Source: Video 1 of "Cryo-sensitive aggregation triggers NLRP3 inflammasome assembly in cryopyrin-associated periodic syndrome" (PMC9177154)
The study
The authors express NLRP3 mutants found in cryopyrin-associated periodic syndrome, an inherited autoinflammatory disease, in human cells and test what controls inflammasome assembly, including temperature and ions.

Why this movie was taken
It is part of the calcium experiments. THP-1 cells (human monocytic line), differentiated with PMA, carry NLRP3-L353P, a mutant linked to familial cold autoinflammatory syndrome, under a doxycycline-inducible promoter. They were loaded with 4 µM Fluo-8 (green, brighter when intracellular calcium rises) for 1 h, then kept at 37°C. Four panels: left, calcium-depleted medium, Ca2+(–); right, calcium-supplemented medium, Ca2+(+); top, no doxycycline in the label; bottom, doxycycline (DOX, 30 ng/mL) to induce the mutant. Confocal images were taken every 5 min from 3 h to 6 h of treatment. No clock or scale bar is visible in the frames supplied. It is not stated whether the movie shows raw or processed images.

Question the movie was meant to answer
Does intracellular calcium differ over time with or without induction of the mutant, and with or without calcium in the medium?

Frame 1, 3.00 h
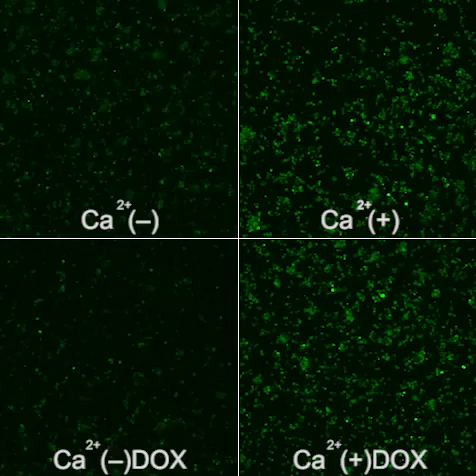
These THP-1 cells, made macrophage-like by PMA, normally hold cytosolic calcium near 100 nM, thousands of times below that of ordinary medium. Pumps in the plasma membrane and ER work against leak and store-operated entry. Doxycycline adds NLRP3-L353P, a mutant prone to assemble with little or no second signal; in another human monocytic line it needed only priming (PMC10966137). In other work, active NLRP3 recruits ASC and caspase-1, which matures IL-1β and cleaves gasdermin D, whose membrane pores let calcium in. Calcium could therefore act upstream of assembly, as a trigger, or rise downstream, as a consequence of pores. Crossing induction with external calcium tests whether the mutant changes cell calcium and where that calcium comes from.

At 3 h, external calcium is the main divide: cells in supplemented medium give clear Fluo-8 signal, singly and in clusters, while those in depleted medium are faint, probably because reduced entry has lowered cytosolic calcium and drained stores. With calcium, induced and uninduced populations look similar, each with a few very bright cells. Without it, the induced field gives less than half the signal of the uninduced one. Fluo-8 is not ratiometric, so that gap could be fewer or less loaded cells rather than lower calcium. Three hours may be too early for enough mutant to have accumulated and assembled.

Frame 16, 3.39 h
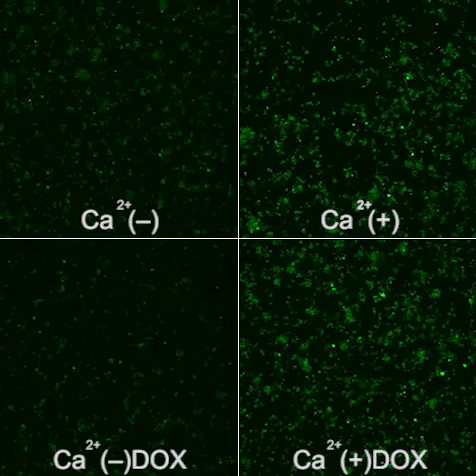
In calcium-supplemented medium, calcium is now changing cell by cell rather than across the population, and this happens with or without the mutant. In the uninduced culture, the brightest cell at 3 h loses most of its signal within about 5 minutes, others brighten and stay bright for ten minutes or more, and two hold a high signal throughout. The induced culture shows similar turnover: one cell becomes intensely bright as others dim. Elevations this long outlast typical store-release spikes, which last seconds to a minute or so and would mostly be missed at 5-min sampling. They could reflect sustained entry or a failing membrane; a loss as quick as the first could be recovery, dye loss or detachment. Because uninduced cells do this too, it need not involve NLRP3 or gasdermin D.

The uninduced population dims slightly overall and the induced one holds up a little better, but dye leakage or bleaching could account for so small a gap. Calcium-depleted cells stay faint with no new bright cells, which fits a need for external calcium.

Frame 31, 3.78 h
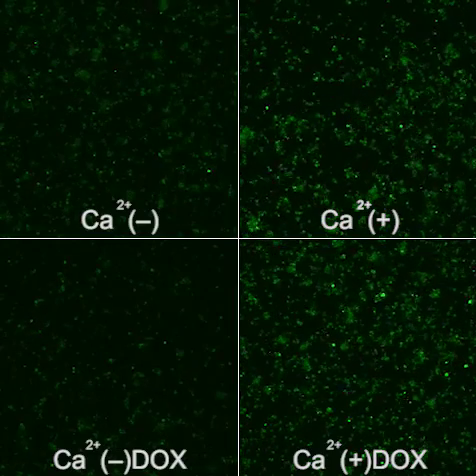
The mutant-expressing culture in calcium-supplemented medium now produces its first brief calcium flares. Two cells become intensely bright at 3.59 h and two others at 3.67 h, and each is back to a faint signal by the next image, about 5 minutes later. All four flares arise where dim cells already lay, so resident cells probably took in calcium abruptly and then either cleared it or lost dye. This is consistent with the time needed to make and assemble the mutant, but neither step is visible.

Several other induced cells stay bright for 20 minutes or more, suggesting sustained entry in cells that still retain dye. Large, lasting gasdermin D pores would be expected to let a small dye like Fluo-8 escape, so these cells are probably not fully permeabilised. The induced population also holds its signal a little better than the uninduced one, although dye retention could differ. Uninduced cells still show turnover, with some earlier bright cells fading as others light up.

Both depleted cultures stay faint, but one uninduced cell, already weakly bright at 3 h, brightens further at the end. Residual calcium, store release or cell damage could produce this.

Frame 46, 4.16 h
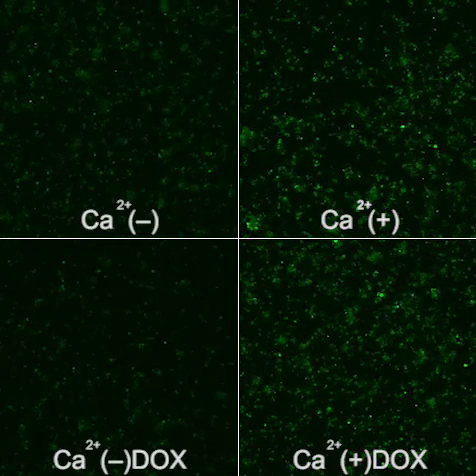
In calcium-supplemented medium, the mutant-expressing cells show calcium elevations on two time scales. Long ones end one by one: a cell bright since about 3.36 h fades by 3.91 h and another, bright since 3 h, by 4.14 h, while a neighbouring bright pair persists and another cell lights up and stays bright. Brief flares become more frequent, about eight in this interval against four in the last. The strongest, at 3.83 h, arises over a dim cell and is gone by the next image, and two more do the same near 4.06 h. A flare this short could be a spike that the pumps cleared, or a calcium flood followed by dye loss through pores or rupture. Without a membrane-integrity dye, these cannot be separated. Debris drifting through is less likely, because the other three cultures show almost no such flares.

Two uninduced cells are bright and sustained, so lasting elevations are not specific to the mutant. The induced population remains only modestly brighter overall.

The bright cell in depleted medium returns to its earlier weak level within about 15 minutes, and both depleted cultures stay faint.

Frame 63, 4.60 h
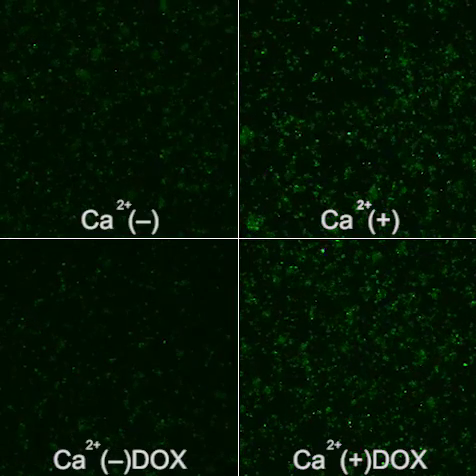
Mutant-expressing cells in calcium-supplemented medium now flare steadily, about a dozen times in this interval and in every image from 4.29 h, each flare fading within one or two images. Uninduced cells flare only rarely and depleted cells not at all. In a companion recording from the same study, induced cells flare in the same way, but almost none do so with the caspase-1 inhibitor VX-765. Caspase-dependent calcium entry, probably through gasdermin D pores, is therefore the best explanation. In other work, activated gasdermin D alone causes calcium flares that need external calcium (PMC8748731). Caspase activity and pores are not themselves visible here.

Several long-lived elevations end, with or without the mutant. One uninduced cell fades within about 10 minutes; another holds until about 4.45 h and has lost most of its signal by the next image; a third persists. The persistent induced pair declines gradually from about 4.3 h. A slow decline fits recovery by pumps, gradual dye loss or bleaching, whereas an abrupt loss would also fit rupture or detachment.

Overall Fluo-8 falls in both supplemented cultures, so these flares have not produced a population-wide calcium rise.

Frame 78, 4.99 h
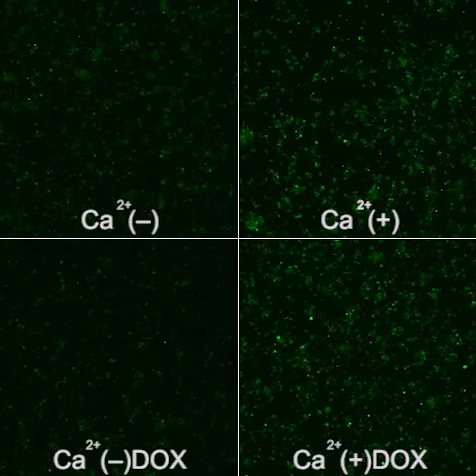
In calcium-supplemented medium, mutant-expressing cells keep producing brief, scattered calcium flares, about fifteen in this interval, while their population signal does not rise. One cell bright at 4.60 h fades by the next image. Others then light up at 4.76, 4.84, 4.91 and 4.99 h, and those before the last image are gone or dim by the next. Most flare sites already held a cell's signal, and afterwards many are dimmer than before. This favours calcium flooding followed by loss of dye or of the cell, as expected in pyroptosis, over full recovery, although death is not shown. One induced cell stays bright throughout, so not every elevation ends quickly.

Uninduced cells behave differently. One that has been bright since 3 h holds a nearly constant signal while shifting slightly, and a weaker neighbour holds too. Another brightens from 4.60 h, peaks near 4.84 h and fades by 4.99 h. Sustained entry in living, dye-retaining cells is probable, and needs no mutant.

Depleted cultures stay faint, without flares or new sustained elevations, again consistent with dependence on external calcium.

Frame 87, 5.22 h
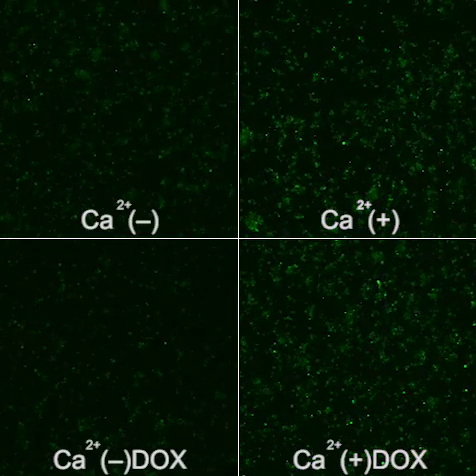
The mutant-expressing cells in calcium-supplemented medium still show both short and sustained calcium elevations, without a population-wide rise. Two cells intensely bright at 4.99 h have lost their signal by 5.07 h, and another lights up at 5.15 h and is gone by 5.22 h. By contrast, one bright cell holds its signal throughout, and a nearby cell stays bright from about 5.07 h.

An elongated cell brightens abruptly at 5.15 h, to well over twice the faint signal already at that spot, and remains bright at 5.22 h beside a gap that was already there. Its fixed position shows a calcium rise in an attached resident cell. Unlike the flaring cells it still holds dye, so calcium entry without full permeabilisation is probable. Whether the mutant caused this one elevation is unproven, because uninduced cells also show sustained ones.

Among uninduced cells, the long-bright cell persists with an almost unchanged signal. Both depleted cultures remain faint, with no new sustained elevations.

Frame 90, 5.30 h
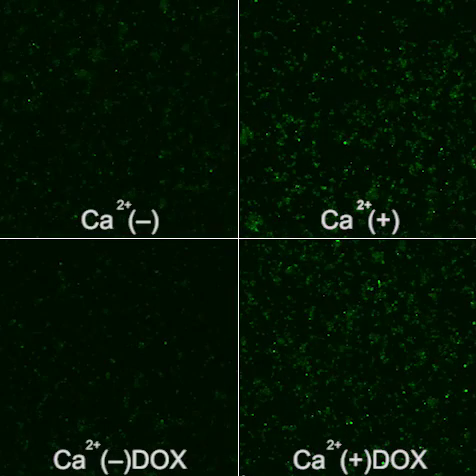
Calcium elevation in the mutant-expressing, calcium-supplemented culture continues in two forms: sustained in some fixed cells, brief in others. The elongated cell beside the gap is still bright in the same place, roughly 10 minutes after it lit up. This strengthens the case for an attached cell that takes in calcium faster than its pumps clear it while still retaining Fluo-8. Several rounded cells, including a close pair, also hold their signal without moving.

Turnover continues around them: cells that flared at 5.22 h have lost their signal, another appears near a persistent bright cell, and one at the field edge brightens from a faint trace. A single image cannot show whether the new signals will last, or whether flaring has slowed.

The bright uninduced cell also persists, so sustained elevation still does not require the mutant. Depleted cultures remain faint. The crisper look of all four cultures is probably video compression, not a shared calcium rise.

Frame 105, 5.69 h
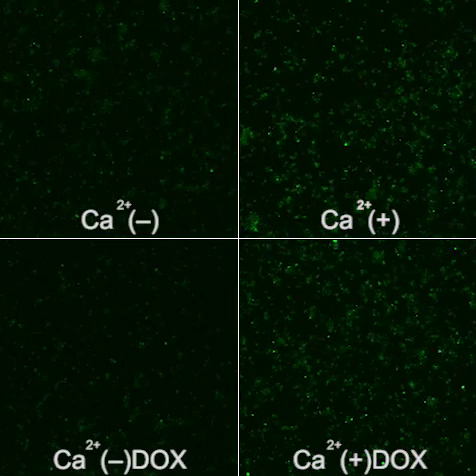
In calcium-supplemented medium, mutant-expressing cells are now losing elevations that had looked sustained. The elongated cell beside the gap becomes compact by 5.38 h and weakens from about 5.53 h. By 5.69 h a compact signal remains there, close to the faint level present before the rise. Its elevation therefore lasted about 25 minutes. Shortening could mean retraction or rounding, and a return to the starting level without complete loss fits pump-driven recovery at least as well as dye leakage, so pyroptosis is not shown in this cell.

Other cells follow different courses. A cell at the field edge brightens, is most intense between 5.38 and 5.61 h and then declines. The close pair dims. One of two long-bright cells, bright for well over an hour, drops to background within one image by 5.69 h while the other persists; so abrupt a loss fits rupture, dye loss or detachment. About eleven brief flares occur in this interval; those before the last image vanish by the next, and new ones appear at 5.69 h.

The bright uninduced cell persists, so sustained elevation still does not require the mutant. Both supplemented populations dim slightly, and depleted cultures stay faint without flares.

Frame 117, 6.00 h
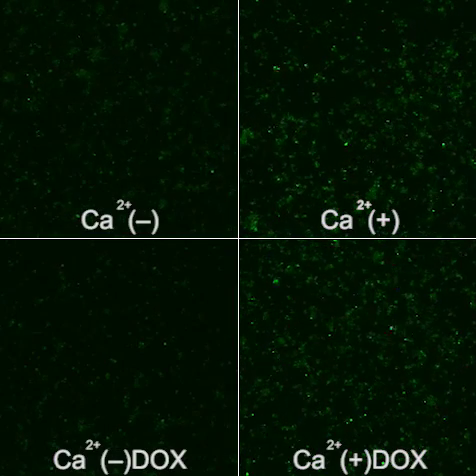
Mutant-expressing cells in calcium-supplemented medium end the series as they have been for over two hours, with brief, scattered calcium flares and no population-wide rise. Two cells bright at 5.69 h are lost by 5.79 h and a third by 5.84 h. Five flare together at 5.92 h and are gone at 6.00 h, when others appear elsewhere. These still fit caspase-dependent calcium flooding followed by dye loss. The close pair persists, dimmer.

Two bright uninduced cells also hold, and two others are bright near the end, so sustained elevation does not require the mutant. In depleted medium, small uninduced cells have stayed visible for most or all of the series, so a steady weak signal does not need much external calcium.

Over three hours, external calcium sets the overall Fluo-8 level. Induction adds the flares: about sixty in the supplemented culture, against three without doxycycline and none in either depleted culture. The mutant's effect on calcium is therefore asynchronous, one cell at a time. It is probably downstream of inflammasome activity, since caspase-1 inhibition removes such flares in the companion recording, although assembly is not shown here.

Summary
Macrophage-like THP-1 cells keep cytosolic calcium low by pumping against leak and store-operated entry, so calcium in the medium strongly affects what Fluo-8 reports. Cells in supplemented medium are clearly brighter than those in depleted medium from 3.00 to 6.00 h. Doxycycline should induce NLRP3-L353P, but neither the protein nor inflammasome assembly is visible here.

Both supplemented populations lose about half their signal over three hours. The depleted ones dim too, which points to dye loss or bleaching as well as any calcium change. Single cells behave differently. In the induced, supplemented culture, brief calcium flares begin at about 3.59 h, become frequent by about 4 h and continue to 6.00 h; most last a single image. About sixty occur, against three without doxycycline and none in depleted medium. They arise where a dim cell already lay, and the site is on average dimmer afterwards. In the study's companion recording, the caspase-1 inhibitor VX-765 almost abolishes such flares. Caspase-dependent entry followed by dye loss is therefore the best reading. Other cells stay bright for tens of minutes or hours, with or without the mutant, probably through sustained entry in cells retaining dye.

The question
The movie answers this largely. Overall Fluo-8 differs with external calcium throughout. Induction makes little difference to the population: with calcium, the induced field is modestly brighter, partly because cells cover more of it, and both decline; without calcium, the induced field has less than half the signal of the uninduced one, possibly from fewer or less loaded cells. Induction does change individual cells, adding asynchronous flares that need calcium in the medium. There is no large, synchronous rise. Flares shorter than 5 min can be missed, Fluo-8 is not ratiometric, and one field is shown per condition. Whether calcium is required for assembly cannot be judged here: flares could be missing in depleted medium because assembly failed or because no calcium could enter.

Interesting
1. Flares are some twenty times commoner in induced than uninduced supplemented cells (3.59–6.00 h). They probably mark calcium entering through gasdermin D pores before dye escapes. In other inflammasome responses, calcium influx precedes uptake of larger dyes (PMC6294780), and gasdermin D alone can cause calcium flares (PMC8748731). Confidence is fairly high for dependence on induction and calcium, moderate for pores. Imaging every few seconds with a membrane-integrity dye and an ASC reporter, with and without gasdermin D, would test this.

2. Some uninduced cells hold high calcium; one keeps a nearly constant signal from 3.00 h to 6.00 h. This could be store-operated entry, or stress from PMA, dye loading or leaky mutant expression. That the signal is sustained is fairly certain; its cause is not. Store-operated channel blockers and cells lacking the transgene would help separate these.

3. An elongated induced cell brightens at 5.15 h, becomes compact by 5.38 h and is back near its starting signal by about 5.6 h. It may have survived its calcium entry, by pumping or by membrane repair, which in other work can remove gasdermin pores (PMC12501301). Confidence is low, from one cell. Tracking many cells with a calcium-insensitive cytosolic dye and a death marker would show how often cells recover.

